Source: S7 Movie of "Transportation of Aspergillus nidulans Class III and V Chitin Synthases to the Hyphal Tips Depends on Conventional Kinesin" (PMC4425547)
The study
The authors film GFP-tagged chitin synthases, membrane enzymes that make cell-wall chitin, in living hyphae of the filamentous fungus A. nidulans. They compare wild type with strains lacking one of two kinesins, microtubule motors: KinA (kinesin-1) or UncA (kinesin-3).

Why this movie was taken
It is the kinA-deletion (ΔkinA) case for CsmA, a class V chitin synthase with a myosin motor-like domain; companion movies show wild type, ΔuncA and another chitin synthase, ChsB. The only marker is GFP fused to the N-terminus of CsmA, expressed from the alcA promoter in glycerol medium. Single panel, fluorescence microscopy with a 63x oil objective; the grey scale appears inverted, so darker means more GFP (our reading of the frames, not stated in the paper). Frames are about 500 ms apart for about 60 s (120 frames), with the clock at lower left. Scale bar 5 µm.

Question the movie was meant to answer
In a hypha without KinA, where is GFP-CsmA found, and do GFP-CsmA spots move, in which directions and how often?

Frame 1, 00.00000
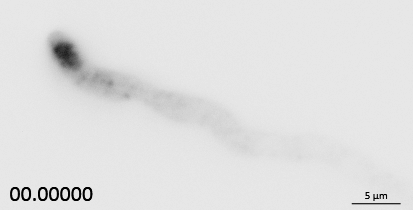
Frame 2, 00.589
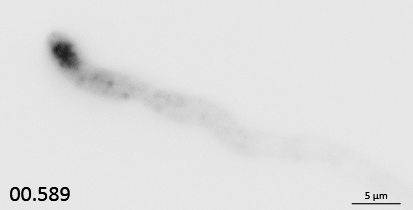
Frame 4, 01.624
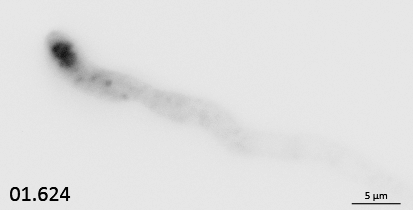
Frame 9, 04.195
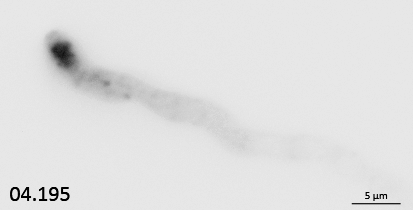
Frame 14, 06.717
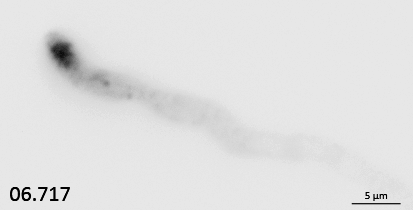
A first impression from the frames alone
CsmA pool stays about 1 µm behind a weakly labelled apex, with no resolved supply. Seen: the dense mass, about 3 µm long, stays separated from the extreme apex by a paler dome for the whole minute, and no carrier is resolved entering or leaving. Known: a Spitzenkörper-type vesicle cluster normally sits close to the growing apex, and a chitin synthase must reach the apical membrane to build wall there. Inference: much of the enzyme may be held on internal membranes upstream of fusion. Losing KinA could then affect the position or last step of delivery, not only long-range transport. The background asks where CsmA is; this offset suggests an intermediate state between localized and delivered. Overexpression from alcA or a tilted tip could also produce it.

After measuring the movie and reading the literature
Without KinA, chitin-making enzyme piles up behind tip
In one filmed fungal filament lacking the microtubule motor KinA, the wall-building enzyme CsmA sits in a dense mass whose front edge stays roughly 1 µm behind the tip for a minute; the paper itself already describes, photographs and plots this shift.

A growing hypha must bring chitin synthase to its apical membrane. In S7, one hypha without kinesin-1 (KinA), most GFP-CsmA sits in a dense mass of about 3 by 2 µm behind a dome with roughly a quarter of its peak signal. The profile rises twice, at the dome edge and at the pool front, in 119 of 120 frames, 1.14 ± 0.12 µm apart. The brightest point lies about 2.5 µm back. The gap narrows from 1.33 to 1.04 µm, and only 3 of 5 drawn axes show the separate dome edge, so the distance is approximate. Clipping and repeated frames do not explain it.

The tests that would establish the cause, namely replicate hyphae, z-stacks, matched expression, markers and photobleaching, cannot be run here. What can be compared is one hypha per movie. The peak lies behind the edge in 2 of 2 ΔkinA hyphae (S7 CsmA, S6 ChsB), though S6 lacks the pale dome and its rise is not far from that of wild-type S5. The two-step profile is absent in 4 of 4 KinA-positive CsmA hyphae (S1, S2, S5, S9). ChsB is natively driven, so alcA is not required; but the ΔkinA CsmA blot band looks stronger than wild type. S7 does not elongate and S1 does, but S2, S5 and S9 do not advance either and keep apical signal.

The second half of the observation, no carrier entering or leaving, is untested where it matters: injected carriers were lost within about 7 µm of the tip. Slow spots do exist, including one drifting 2-3 µm away from the tip.

The paper already contains the finding. It states 'large accumulations at subapical regions' and 'wider peaks ... approximately 1 μm behind the tip', shows the mass behind a paler dome in Fig 2C and plots it in Fig 2D. It counts almost no ΔkinA transport near the tip (Fig 4) and reports similar accumulations with KinA-rigor. Its Discussion considers KinA delivery and mislocalised dynein, with myosin-5 and the myosin-like domain as later steps.

The reader's inference, a pool held before fusion with KinA affecting the last step, is possible but untested. Other work shows myosin-V can support growth without microtubule transport (PMC3237463), so some delivery in ΔkinA is expected.

Verdict: a real offset in this hypha, probably (about 75%) caused by KinA loss, and already reported by the authors. Only the minute-long record of the gap is added.

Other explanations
Probabilities are for being the main cause unless stated; the last is a sub-case of KinA loss.
1. Higher CsmA level from alcA: 12%. For: S3 blot, ΔkinA band looks stronger than wild type (by eye, no loading control shown). Against: ΔuncA band is at least as strong yet S9 (1 of 1) is apical; natively driven ChsB also shifts.
2. Slow or arrested tip whose vesicle cluster withdrew: 8% as main cause, 20% as contributor. For: S7 does not measurably elongate while S1, with an apical spot, does. Against: S2, S5 and S9 edges do not advance either and keep apical signal (3 of 3).
3. Tilt or defocus: 5% as main cause. Against: the dome has its own edge and Fig 2C shows the same geometry in what appears to be another hypha. No z-stack, so the exact distance is uncertain; 2 of 5 axes lose the dome edge.
4. Display scaling or saturation: below 2%.
5. Blocked last step of delivery (the reader's reading): 12%. Not excluded, not isolated by any test here.

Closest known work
Nearest: PMC4425547 (source, opened): same strain, same distance, same shift. Left as new: only the frame-by-frame gap in one hypha.
PMC9802684 (passages read): kinA autoinhibition-motif mutants; RabE line scans show more signal 0.65-1.43 µm from the tip in the kinA-K895*, ΔmyoV double mutant than in ΔmyoV. Similar readout; not a kinA deletion, not a chitin synthase.
PMC3237463 (passages read): myosin-V supports polarized growth without microtubule transport; no chitin synthase in the passages read.
PMC10163080 (passages read): summarises ChsB delivery by kinesin-1 to the Spitzenkörper, membrane and recycling; no ΔkinA pool geometry in the passages read.
PMC7967022 (abstract only): class V chitin synthase in Zymoseptoria; different species and question.
PMC5385943 (RAB11 and kinesin-1): not available to open.

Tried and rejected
Carrier search by background-subtracted kymograph with injected carriers: no fast track in S7, but the control fails within about 7 µm of the tip, so no evidence about supply to the pool; it was not run on a wild-type movie. A check, and the pool part of a check, used a doubly inverted image and were discarded and redone in a check. Saturation and repeated frames checked; axis dependence checked (3 of 5). Tip arrest checked against companions. The 10-90% measure in S5 is noisy (0.54-3.4 µm), so the 10-50% rise was used; S1's late frames are cut by the start of the line.

